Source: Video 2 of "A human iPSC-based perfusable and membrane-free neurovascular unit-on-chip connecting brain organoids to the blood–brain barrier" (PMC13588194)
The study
The authors build a membrane-free microfluidic chip that places a slice of human cortical brain organoid in an open-top chamber beside a perfusable channel for blood–brain barrier cells. A low ridge holding collagen I hydrogel (the capillary pressure barrier) separates the two. They culture the parts separately and together.

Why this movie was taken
It is one of five live recordings of organoid slices cultured with iPSC-derived endothelial cells, brain pericytes, or both. This one is probably with endothelial cells only, but the file does not say. Brightfield shows the slice (dark tissue) and the chip. Green is GFP made from an AAV under the human GFAP promoter, marking GFAP-expressing cells (astrocytes); not every cell is expected to be labelled. Single view; the organoid chamber is the large pale area, and the barrier and channel should lie along the top (inferred from the chip design). The paper gives 90 h in total for these recordings; 47 frames, so about 2 h apart if evenly spaced. No clock is printed. Scale bar 500 µm.

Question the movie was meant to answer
How do the organoid slice and its GFP-labelled cells behave over days beside the barrier compartment?

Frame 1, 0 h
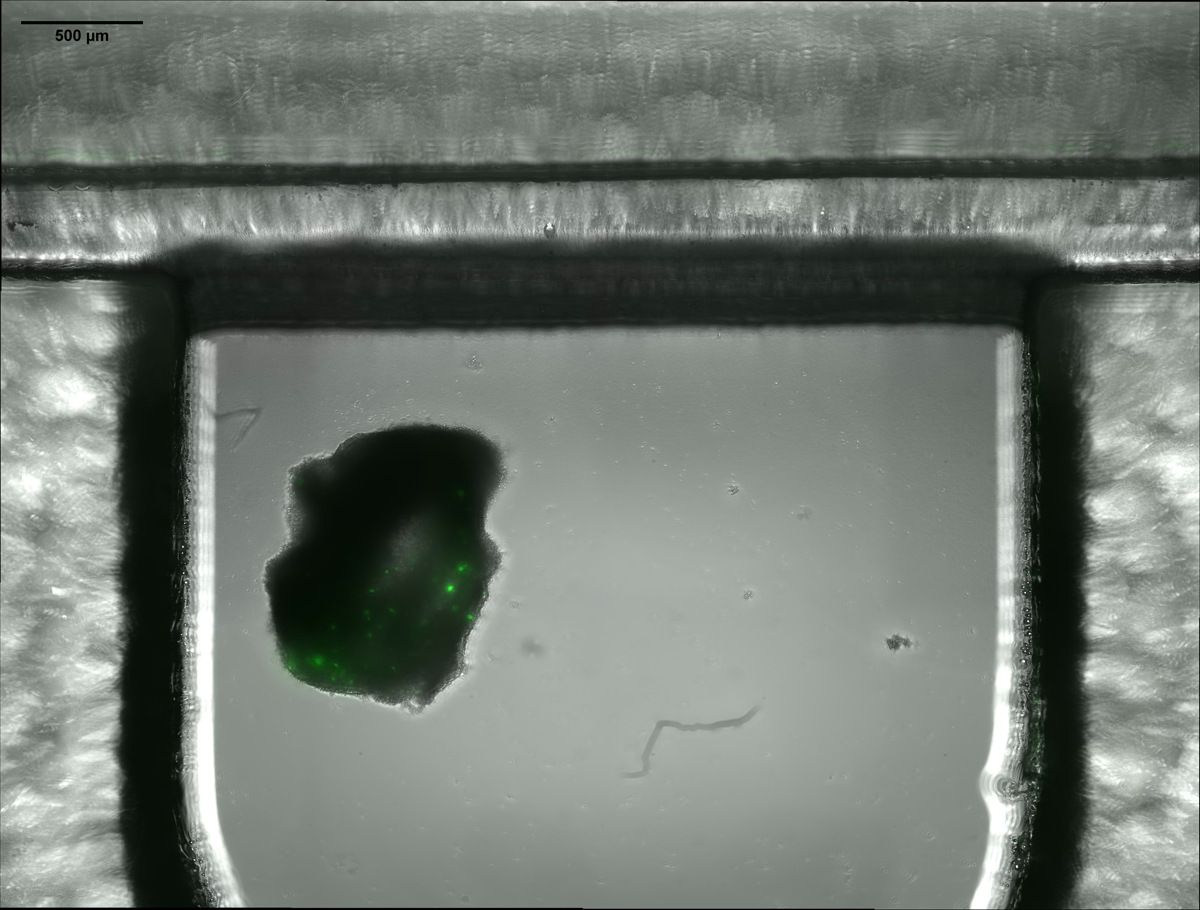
The system is a living slice of human cortical brain organoid, a mixed neural tissue of progenitors, neurons and glia, kept in an open chamber beside a collagen-topped ridge and the channel meant for blood–brain barrier cells. In the brain, astrocytes contact the vessel wall and exchange signals with endothelium and pericytes that help maintain the barrier. With no membrane here, soluble factors, and possibly cells, could pass between the compartments through the gel. The experiment asks whether the slice stays healthy, attaches and sends out cells or processes, and what its glia do over about four days. GFAP is made by radial glia of the developing brain as well as by astrocytes (PMC11660530), so the reporter need not mark mature astrocytes only.

At the start the slice is a compact island about 1 × 1.2 mm, some 400 µm from the barrier side. It is thick and cell-dense enough to block most transmitted light, except for a paler patch near the middle that is probably thinner tissue or a cavity. Its rim is irregular but sharply bounded. Fine specks already dot the floor beside the barrier-facing rim, probably shed cells or debris, but no processes or clearly migrating cells are resolved, so outgrowth has not visibly begun. GFAP-driven GFP marks only scattered cells, mostly in the half away from the barrier. This sparseness may reflect few GFAP-expressing cells, patchy AAV uptake or light lost in dense tissue, so it is not a cell count. Endothelial cells cannot be identified at this scale.

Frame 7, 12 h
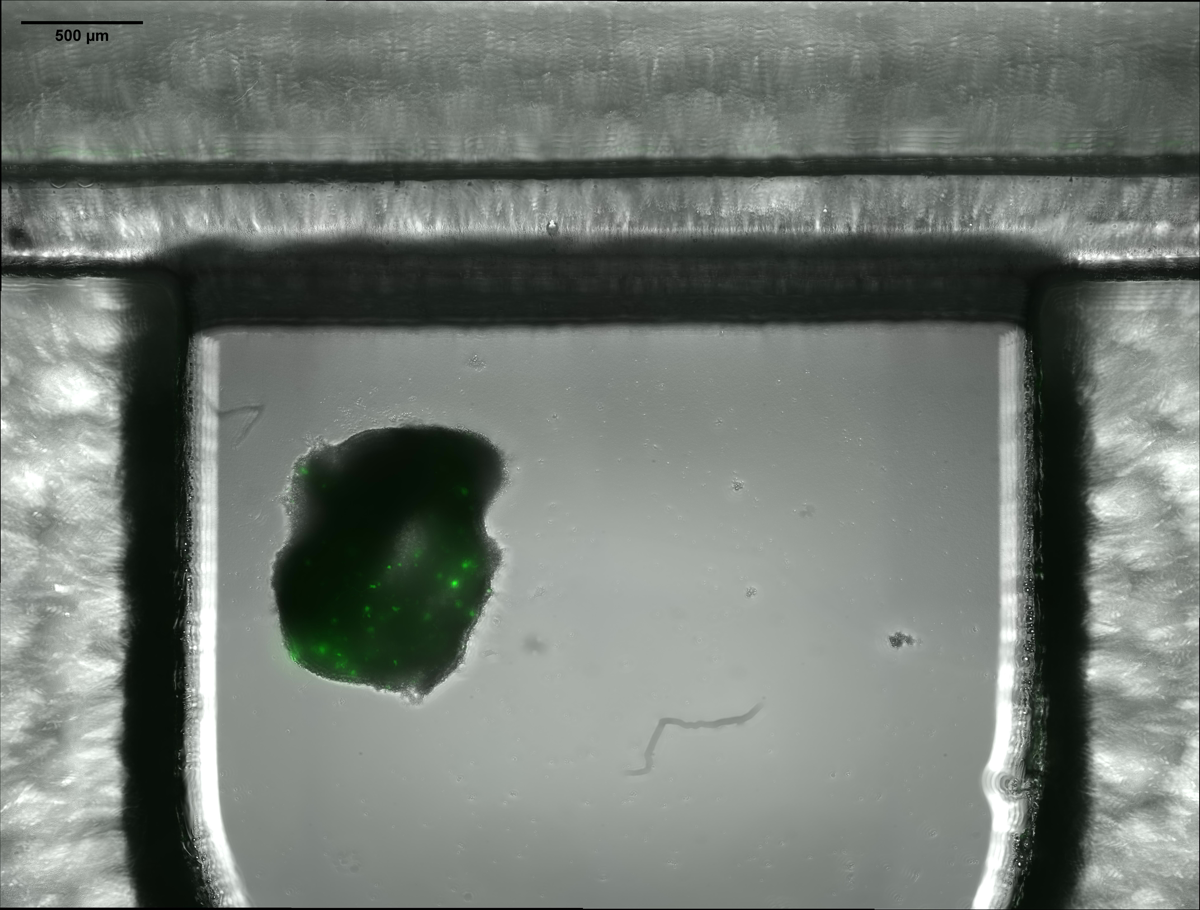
The slice is rounding up slightly while more of its GFAP-expressing cells become detectable. Its end away from the barrier has drawn in by about 35 µm and its wall-side flank by about 15 to 20 µm relative to the chamber floor, small projections there have smoothed, and its shadow covers about 5% less area. Actomyosin tension and cell–cell adhesion pulling a cut surface together probably explain this, although loss of loose edge cells or settling could contribute.

GFAP-driven GFP strengthens gradually, with more and brighter spots in the half away from the barrier. A reporter cell or cluster at the wall-side, barrier-facing corner, barely visible at 0 h, is now clear. The brightest deep cells hold their places within the tissue, so the added signal looks like cells crossing the detection threshold rather than migrating in. GFP accumulating from the AAV is the simplest cause; higher GFAP promoter activity, from maturation or a response to slicing, is also possible.

The specks beside the barrier-facing rim mostly keep their places, which fits shed material better than outgrowth. The corner rim itself is turning ragged, possibly the first cells loosening from the edge.

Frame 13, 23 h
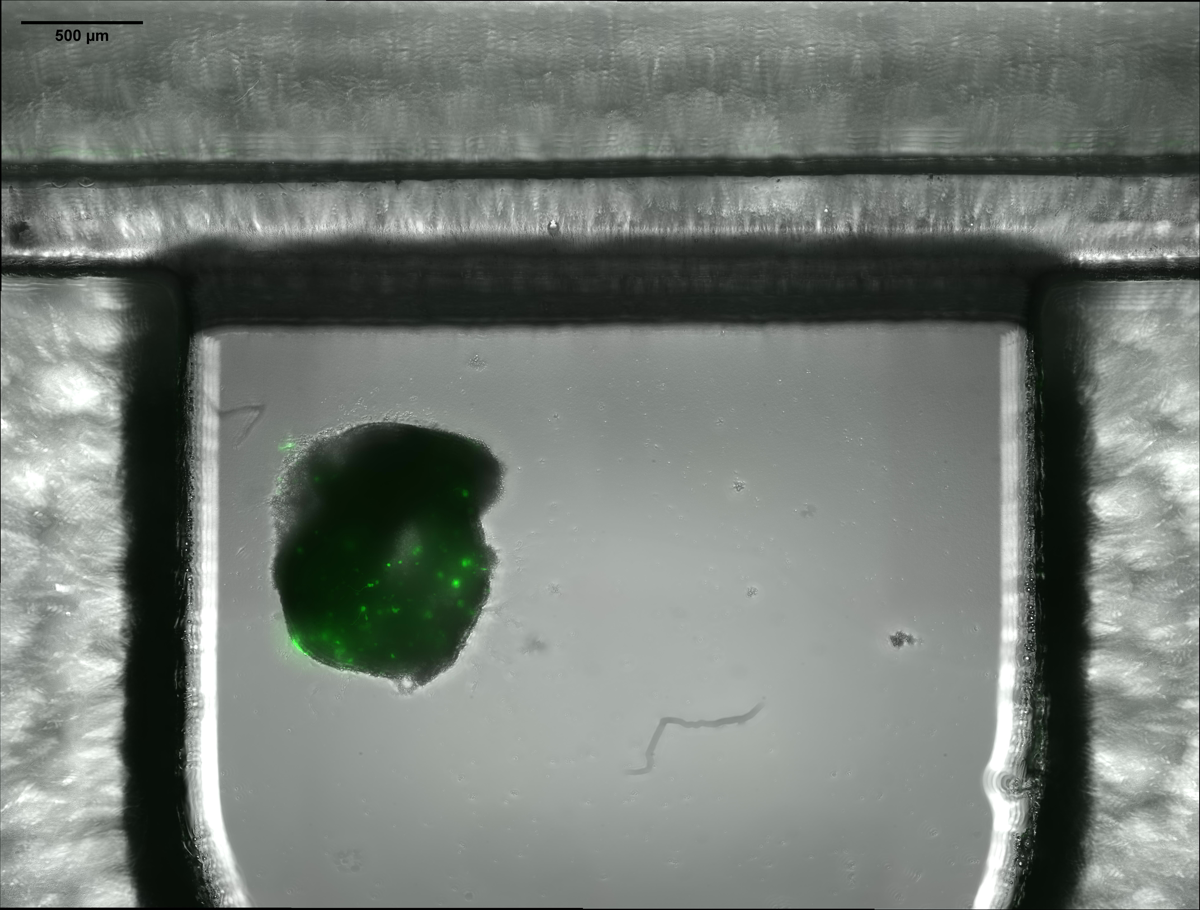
The slice now does two things at once: its dense body keeps compacting while its barrier-facing corner, on the side nearest the chamber wall, spreads onto the floor. A thin, granular fringe there widens by about 50 µm and fills the notch in the flank. Because the fringe grows out continuously from the ragged corner rim, cells attaching and crawling out, pulling on the substrate through adhesions, explain it better than shedding.

One GFAP-reporter cell, or a tight cluster, moves from inside the rim to the fringe's outer edge, about 120 µm since 12 h, at a fairly steady 10 to 12 µm/h. It could be migrating, perhaps as a radial-glia-like or immature astrocyte, or riding the advancing cells. Its path is outward from the nearest edge, so it is not evidence of attraction to the barrier.

Deeper GFP cells largely stay put, and the far end retracts by almost another 40 µm and smooths further, consistent with continuing tissue tension.

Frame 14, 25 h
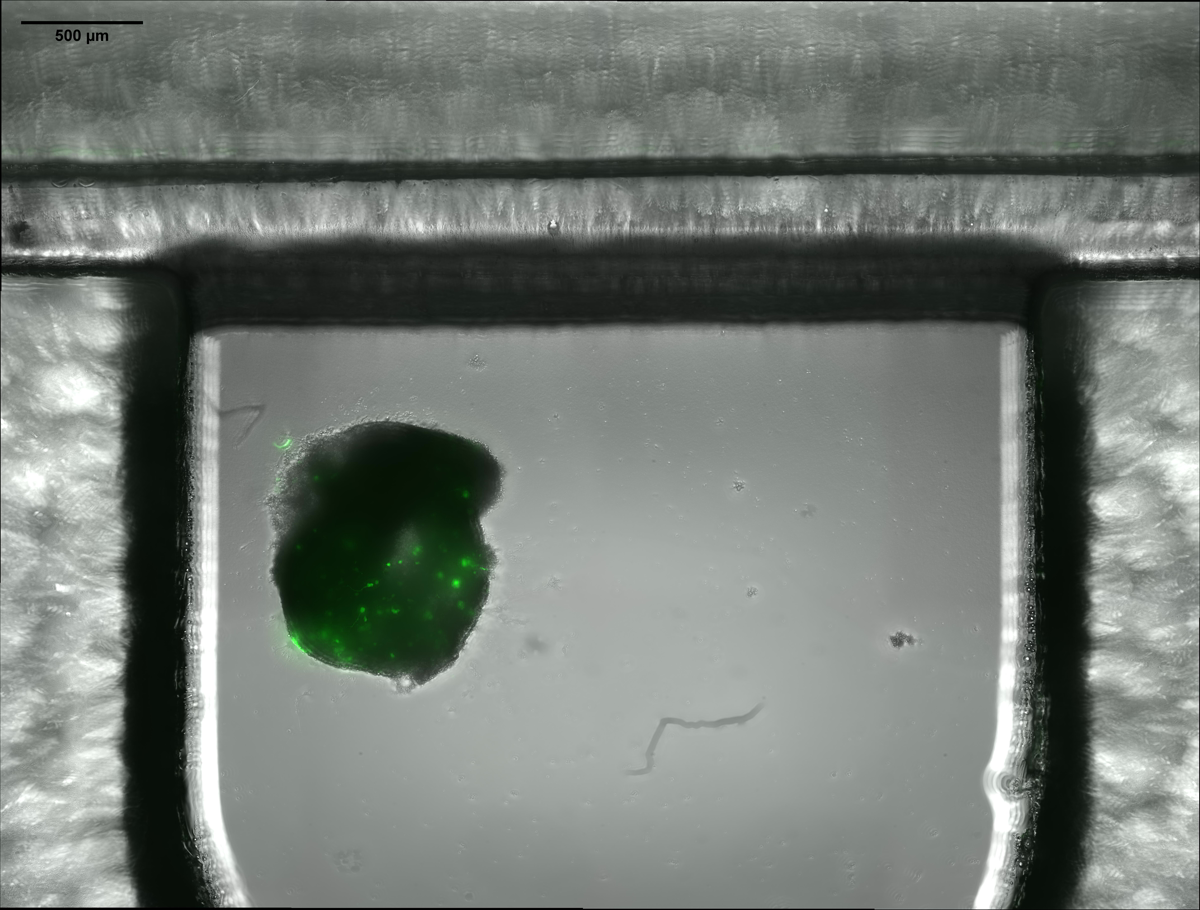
The outgrowth zone keeps advancing while the slice body holds its shape, so over these two hours the active biology is at the rim. On the wall-side barrier-facing corner the granular fringe pushes out by perhaps another 20 to 30 µm, most clearly over the former notch, which fits cells gaining traction on the floor.

The GFAP-reporter cell or cluster at the fringe edge moves outward by only about 20 µm but changes form, from a small star with short arms to a compact crescent. Retraction of processes and remodelling of the actin cytoskeleton during crawling could do this; rounding for division, detachment or a change in focus are alternatives.

On the flank facing the chamber interior, fine hair-like extensions project from the rim, and a short GFP-positive streak there suggests that some are glial processes. They were already present at 23 h, so outgrowth is not confined to one corner. Deep GFP cells stay in place.

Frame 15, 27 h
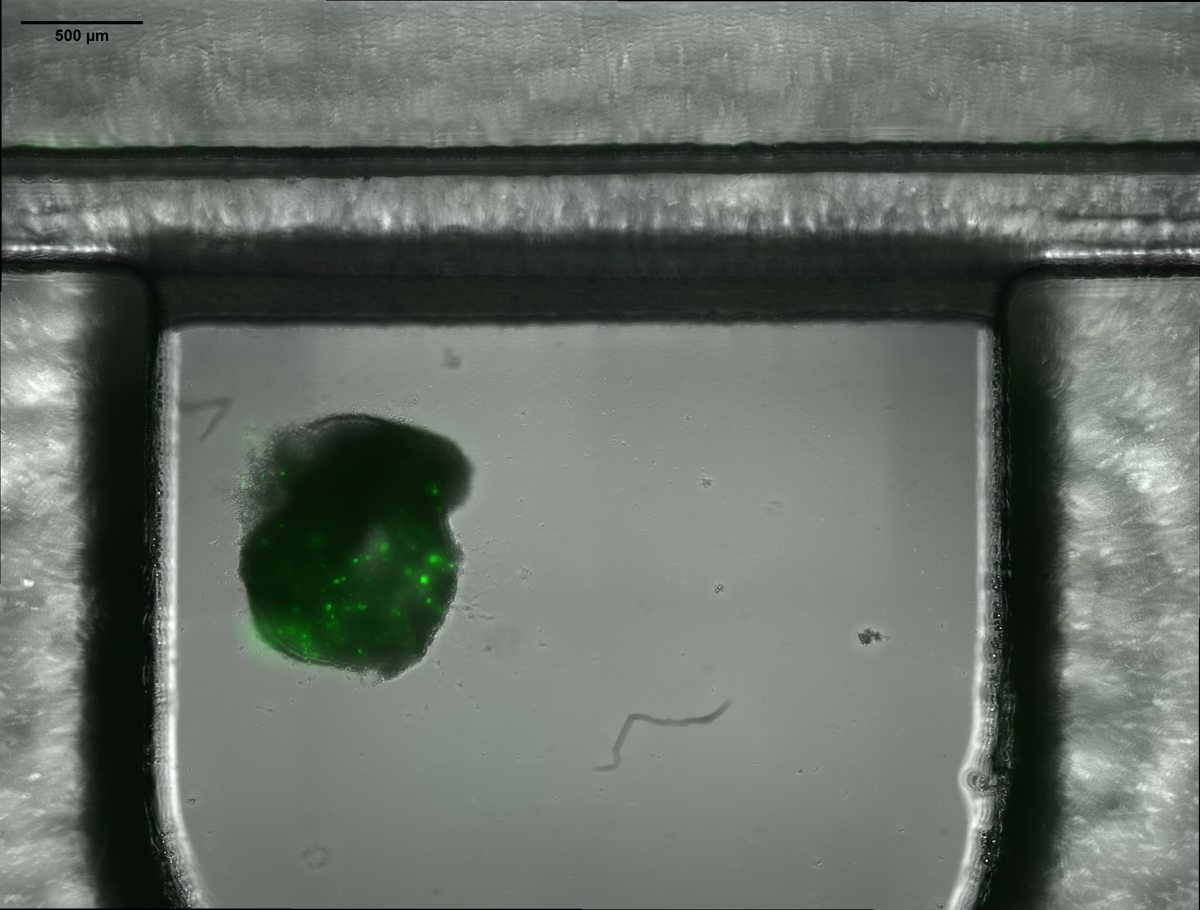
The slice body is essentially unchanged over these two hours, but cells or processes that have left it can now be made out on the surrounding floor. The chamber and slice shift together and the focal plane changes, so the tissue itself has not migrated. Off the interior-facing flank and the far end, small elongated bodies and fine strands lie near the rim, and a few compact bodies sit up to about 350 µm away. They are probably migrating cells and neurites or glial processes; much of this outgrowth was probably already there but out of focus.

The wall-side fringe looks looser and more granular, with several faint GFAP-reporter spots, which fits cells dispersing as they trade cell–cell for substrate adhesion. Its front advances by no more than about 10–20 µm.

The outermost reporter cell or cluster is nearly where it was, but it is now a diffuse haze because the focus has moved off it, so its form can no longer be followed. Deep GFP cells keep their arrangement.

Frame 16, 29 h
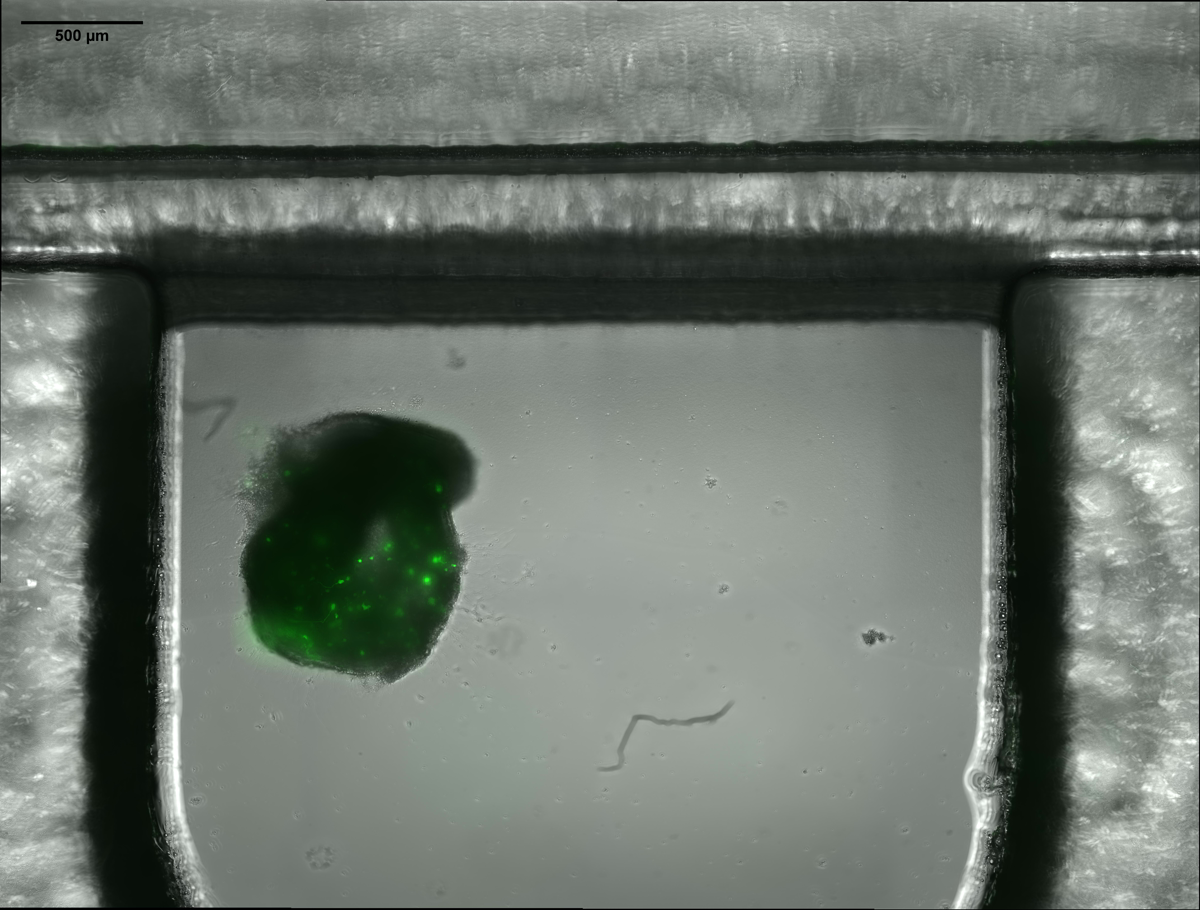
The slice body changes little, but small cells on the floor around it are moving. The tissue and chamber walls shift together by about 15–20 µm; once this is allowed for, deep GFP cells hold their places within a few micrometres and the barrier-facing rim gains only about 8 µm. That gain is close to the limit of drift and focus and similar to the step just before the refocus, so two hours are too short to say that the tissue has come to rest.

The wall-side fringe remains attached and granular, with faint GFAP-reporter spots still at its outer part. Strands next to the interior-facing flank persist, as expected of anchored processes. Many compact bodies there and off the far end have changed position while fixed specks between them have not, and one about 350 µm from the rim moves roughly 40 µm. Crawling cells explain such independent movement better than stage drift, although loose cells nudged by the medium could look similar. They carry no visible GFAP reporter, so they may be neuronal or glial progenitors, or another cell type; the movie does not say.

Visible strand outgrowth remains local to the slice, with no sign of contact with the barrier.

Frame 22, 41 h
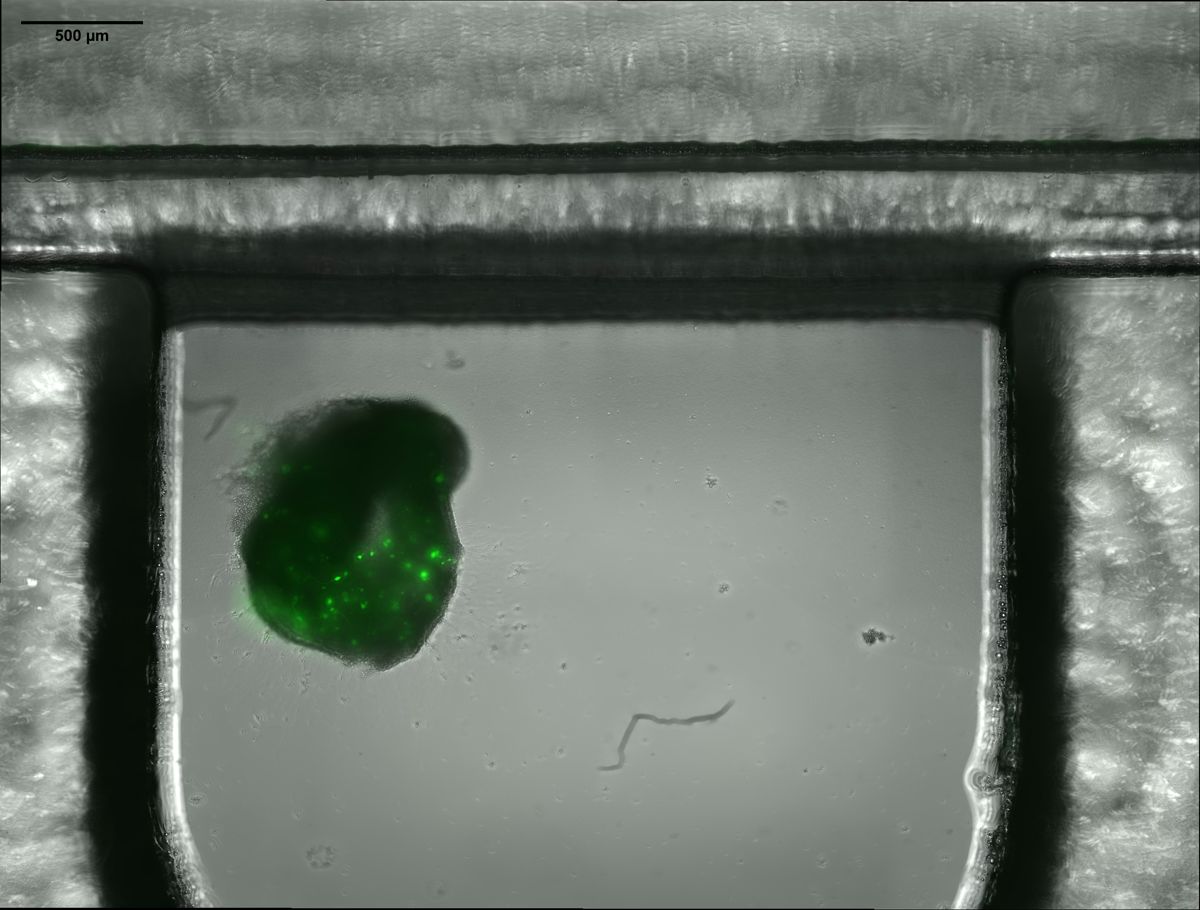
The slice is slowly shifting and reshaping as a coherent tissue. Against fixed chamber walls, its barrier-facing lobe advances about 60 µm and its far end draws in about 50 µm, so its length barely changes. GFAP-reporter cells in the middle move only about 20–25 µm the same way, and one in the lobe about 45 µm. The tissue is therefore deforming as well as moving, and the paler patch lengthens, perhaps from stretching or thinning.

Traction from attached outgrowth, combined with actomyosin contraction, probably drives this; settling or weak anchorage of the far end could contribute. The direction alone does not show attraction to barrier cells.

The wall-side fringe breaks into spiky, finger-like projections, and more fine radial strands and small bodies surround the far end and interior-facing flank, consistent with glial processes, neurites and dispersing cells. Reporter-negative bodies roam the floor several hundred micrometres from the slice, some apparently covering about 100 µm between frames, much faster than the tissue. Most GFAP-reporter cells keep their neighbours inside the slice, but a short streak and faint spots now lie just outside the far rim, so a few labelled cells or processes are beginning to leave.

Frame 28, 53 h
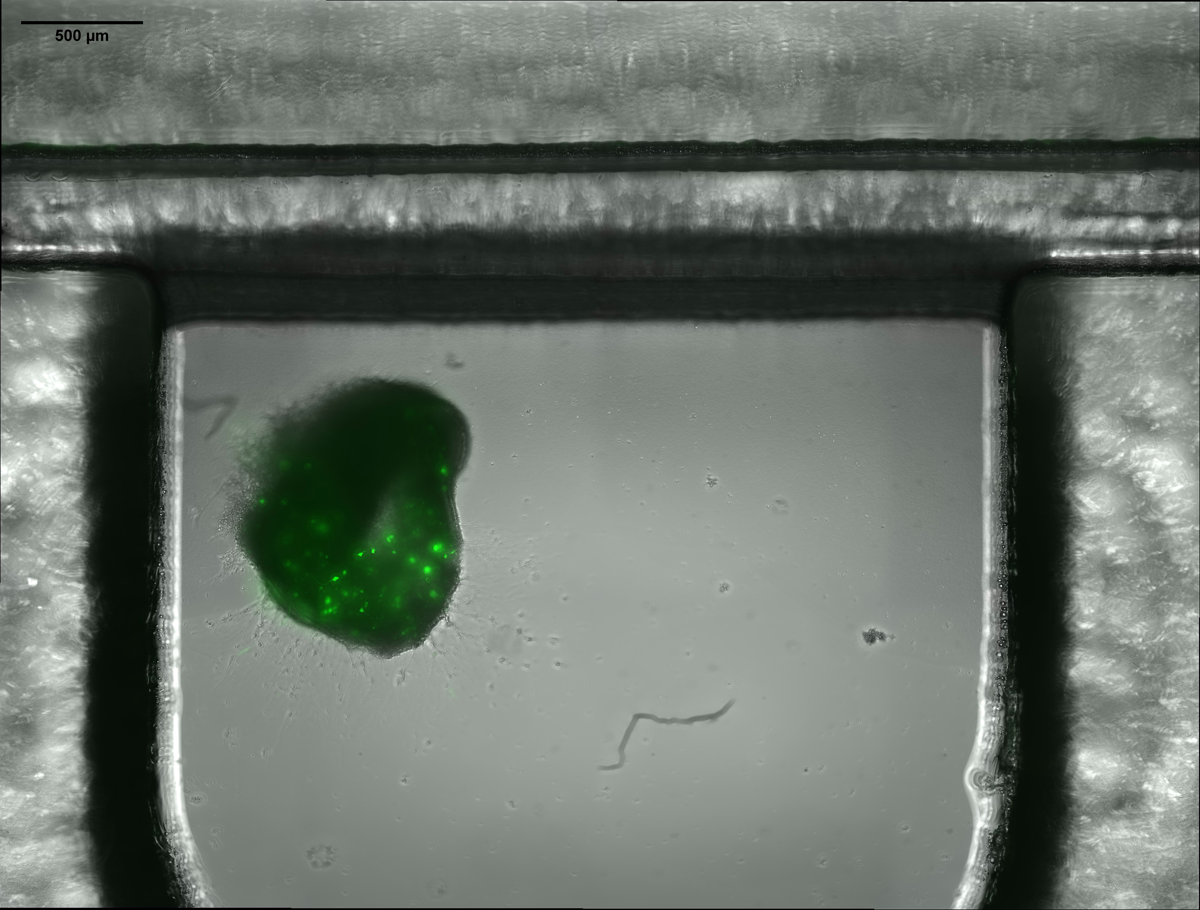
GFAP-reporter cells are now leaving the slice, while a radial halo of outgrowth builds around it and its body keeps shifting toward the barrier. A spindle-shaped reporter cell just outside the far rim travels about 115 µm outward, mostly between 43 and 51 h at roughly 14 µm/h, then pauses. A second reporter spot beyond the opposite part of that rim moves outward about 100 µm, largely after 47 h. Such spindle-shaped, outward-moving cells could be radial-glia-like cells or immature astrocytes.

Around the far end and the adjoining interior-facing flank, sparse short strands become a fan, dense to roughly 150 µm with single strands reaching 300 µm or more. The far end recedes only about 50 µm, so tissue withdrawal alone cannot account for their length. Actin-driven extension of neurites and glial processes, with cells migrating along them, is the likely cause; most strands lack GFP.

The barrier-facing lobe advances about 80 µm, while central GFAP-reporter cells move only about 10–25 µm and keep their neighbours, so the tissue is still deforming. Because the far end retreats despite its growing fan, those strands are probably not dominating the force balance; stronger traction at the barrier-facing side or internal contraction could outweigh them. The fan and the emigrating labelled cells head away from the barrier, which argues against outgrowth directed only toward it.

